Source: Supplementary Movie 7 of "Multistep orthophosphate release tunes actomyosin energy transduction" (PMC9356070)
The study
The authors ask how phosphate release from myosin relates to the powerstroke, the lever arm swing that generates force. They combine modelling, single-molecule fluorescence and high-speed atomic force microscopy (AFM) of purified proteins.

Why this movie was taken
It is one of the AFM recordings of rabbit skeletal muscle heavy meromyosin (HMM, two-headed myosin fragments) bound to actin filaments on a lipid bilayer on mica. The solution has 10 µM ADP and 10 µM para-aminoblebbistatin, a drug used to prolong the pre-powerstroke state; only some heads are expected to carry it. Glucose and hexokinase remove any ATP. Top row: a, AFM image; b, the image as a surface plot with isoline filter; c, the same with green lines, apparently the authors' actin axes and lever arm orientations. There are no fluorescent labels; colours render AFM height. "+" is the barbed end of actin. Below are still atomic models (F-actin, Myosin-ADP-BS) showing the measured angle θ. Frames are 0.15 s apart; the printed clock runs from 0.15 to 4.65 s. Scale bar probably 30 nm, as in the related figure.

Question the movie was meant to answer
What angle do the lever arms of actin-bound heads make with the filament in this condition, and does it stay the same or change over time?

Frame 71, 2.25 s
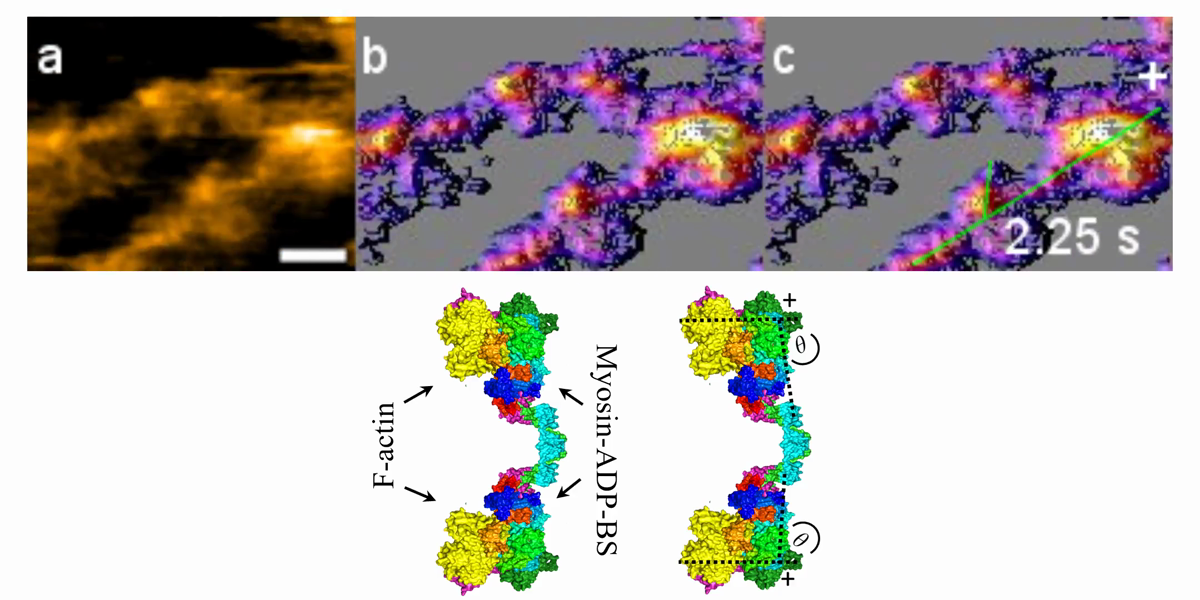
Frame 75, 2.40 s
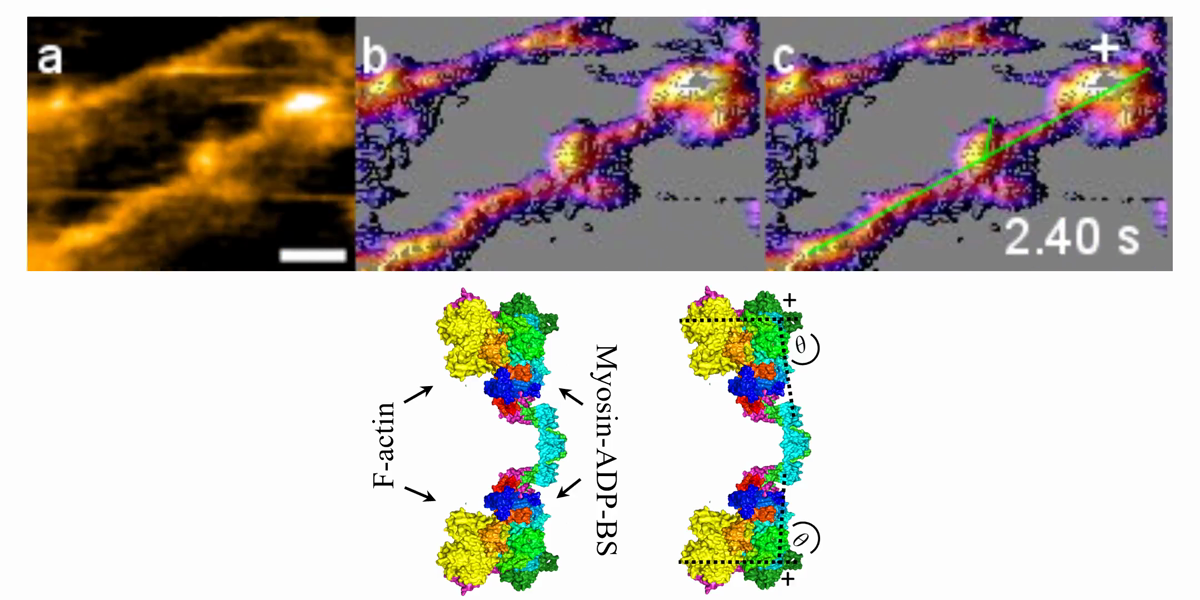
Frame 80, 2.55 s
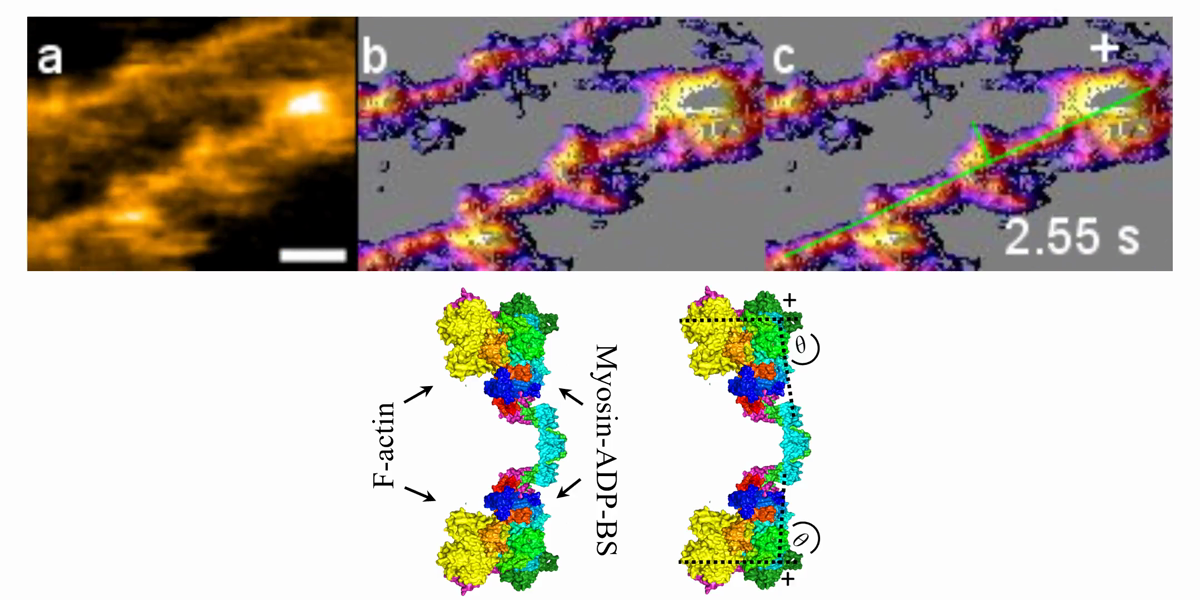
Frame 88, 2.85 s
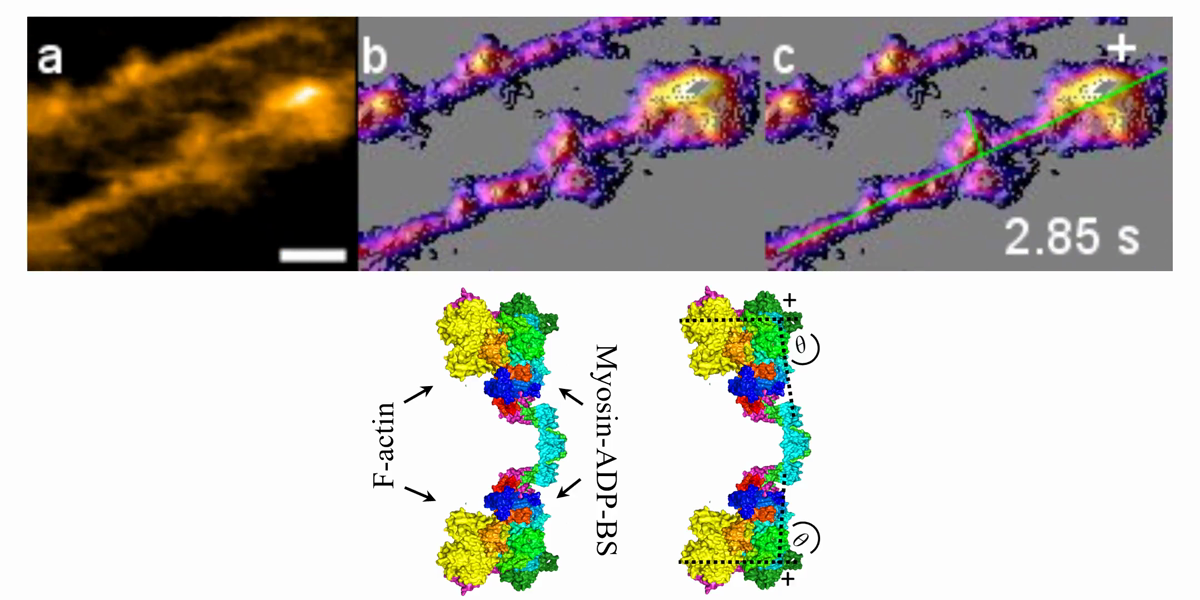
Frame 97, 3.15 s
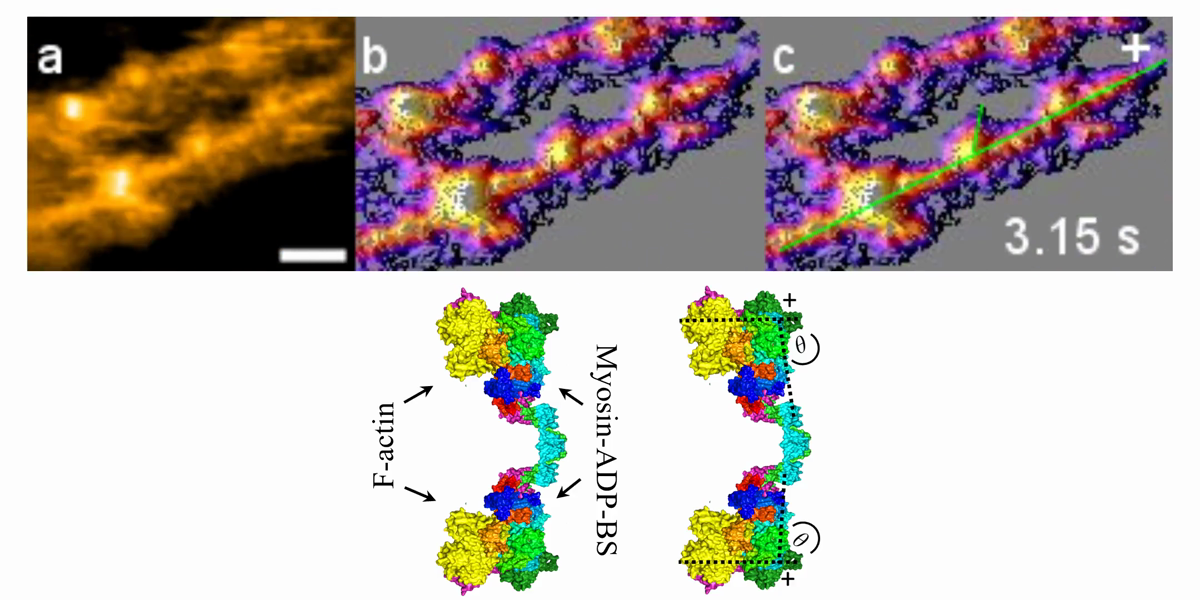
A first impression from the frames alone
One actin-bound head's lever trace alternates between a leaning and an upright posture in successive images without ATP. Seen: the knob stays at nearly the same place on its filament while the drawn lever goes from about 50° to 90°, 50°, 85° and 57° from the barbed direction (2.40, 2.55, 2.70, 2.85, 3.00 s). At 2.70 s the height projection also reaches farther barbed-ward. Known: with ATP removed the normal cycle cannot re-prime a stroked lever. Inference: the head may exchange drug within a few hundred milliseconds, or actin-bound ADP myosin may move reversibly between two lever positions under small strain. Either would mean that the lean and the stroke are not locked together. The lines are hand placed, and the blurred outline does not always follow the traced angle, so the size of each switch is uncertain.

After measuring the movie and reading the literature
Drawn myosin lever swings; image barely supports it
The authors' drawn line for one muscle myosin head does swing between leaning and upright over five images, but the authors single out this very sequence themselves, and none of three automatic measurements of the image reproduced the swing.

The decisive tests, blinded re-tracing and fitting of simulated heads to raw heights, could not be run here, so what moves the lever, if it moves, is untested.

Muscle myosin pulls on actin by swinging a lever arm. Here two-headed myosin sits on actin with ADP and para-aminoblebbistatin, ATP having been removed, and the question is whether a bound head can swing its lever back as well as forward.

The first reader noticed one knob whose drawn lever leans, stands, leans, stands and leans. The drawing is as described in 5 of 5 images: 50, 88, 52, 83 and 56 degrees from the barbed direction, base nearly fixed. Neither repeated frames nor panel stretching produces it.

Whether the molecule did this is less clear. The swing is a tip shift of about five raw pixels, 9 nm. Three automatic measurements, two on the height image and one on the surface-plot outline, did not follow the drawn alternation (0 of 3). One of them was checked on simulated heads and separates 52 from 85 degrees, though not 35 from 52; real frames add streaks and uncertain axis placement. Against this doubt, the outline by eye leans the drawn way in 4 of 5 images; at 2.40 s no tail is clear, and at 3.00 s a streak crosses the knob. Five values alternate strictly in 27% of random orders.

Traced heads in other movies jump too. Steps of at least 20 degrees were 7 of 12 here, 8 of 39 in another drug movie, 7 of 17 with vanadate, 4 of 27 in one ADP-only movie and 0 of 8 in another. The higher share here speaks for the authors; the ADP-only jumps speak against a drug-specific event. Traced frames and intervals differ, so the comparison is descriptive.

I infer, at about even odds, that a modest outline change was amplified by hand tracing. A genuine reversible swing remains at about 0.3. Re-binding is also open: by eye no bridge to the second filament is visible at this knob, and the authors call single-filament binding less certain. Drug exchange is unsupported.

None of this is new. The paper reports repeated back-and-forth lever transitions in this condition, plots angles in Fig. 6b,d from data including this movie, and says the stroke and its reversal occur with only ADP. The peer-review file names precisely 2.40-2.55-2.70-2.85-3.0 s of this movie and debates re-binding. This is the authors' own showcase; I add only that its size was not recovered automatically from the published pixels.

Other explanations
1) Reversible lever swing of actin-bound ADP(-PAB) myosin, the authors' reading: about 0.3. For: excess of upright angles with PAB in Fig. 6b,d, more large steps with drug, drawn base stays put, outline by eye in 4 of 5 images. Against: recovered by 0 of 3 automatic measures; jumps also in ADP-only traces (4 of 27).
2) Detachment and re-binding, or another head occupying the site: about 0.15. For: by eye, no bridge from this knob to the upper filament in these frames (not quantified), although the legend describes heads bridging two filaments; the authors say single-filament binding raises this risk. Against: they consider it less likely without ATP.
3) Drug exchange within 0.15 s: under 0.05; occupancy not measured, no dose series.
4) Repeated/spliced frames or panel stretching: not the cause.

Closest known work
PMC9356070 (source; the only paper opened): same movie, frames and interpretation; left as new is only the reader's untested drug-exchange alternative and my failure to recover the swing automatically. Abstracts only, not opened: PMC7582316 (blebbistatin-bound myosin-ADP structure between pre-powerstroke and rigor): same class of ligand, static, no actin-bound switching. PMC9100425 (flexible fitting of myosin V state into AFM images): a method that could test the angle, different myosin. PMC3998885 (simulated lever swing and Brownian motion). PMC12158783 (time-resolved cryo-EM of primed myosin-5 on actin): forward swing.

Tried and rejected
Raw copy of this recording in Movie 17: no match (best correlation 0.78, at inconsistent frames). Panel stretching as the source of the swing: rejected. Three automatic angle measures: none followed the traces. Overlays of drawn lines on panel a were misregistered by about 5 nm and not used as evidence. Cross-condition step counts come from a hand-curated same-site list of automatic line fits; heads, traced frames and intervals differ, so they are descriptive. The list includes only part of the traced levers; fits in Movie 6 near 20 or 150-170 deg belong to another line set in the frame corner and were left out.

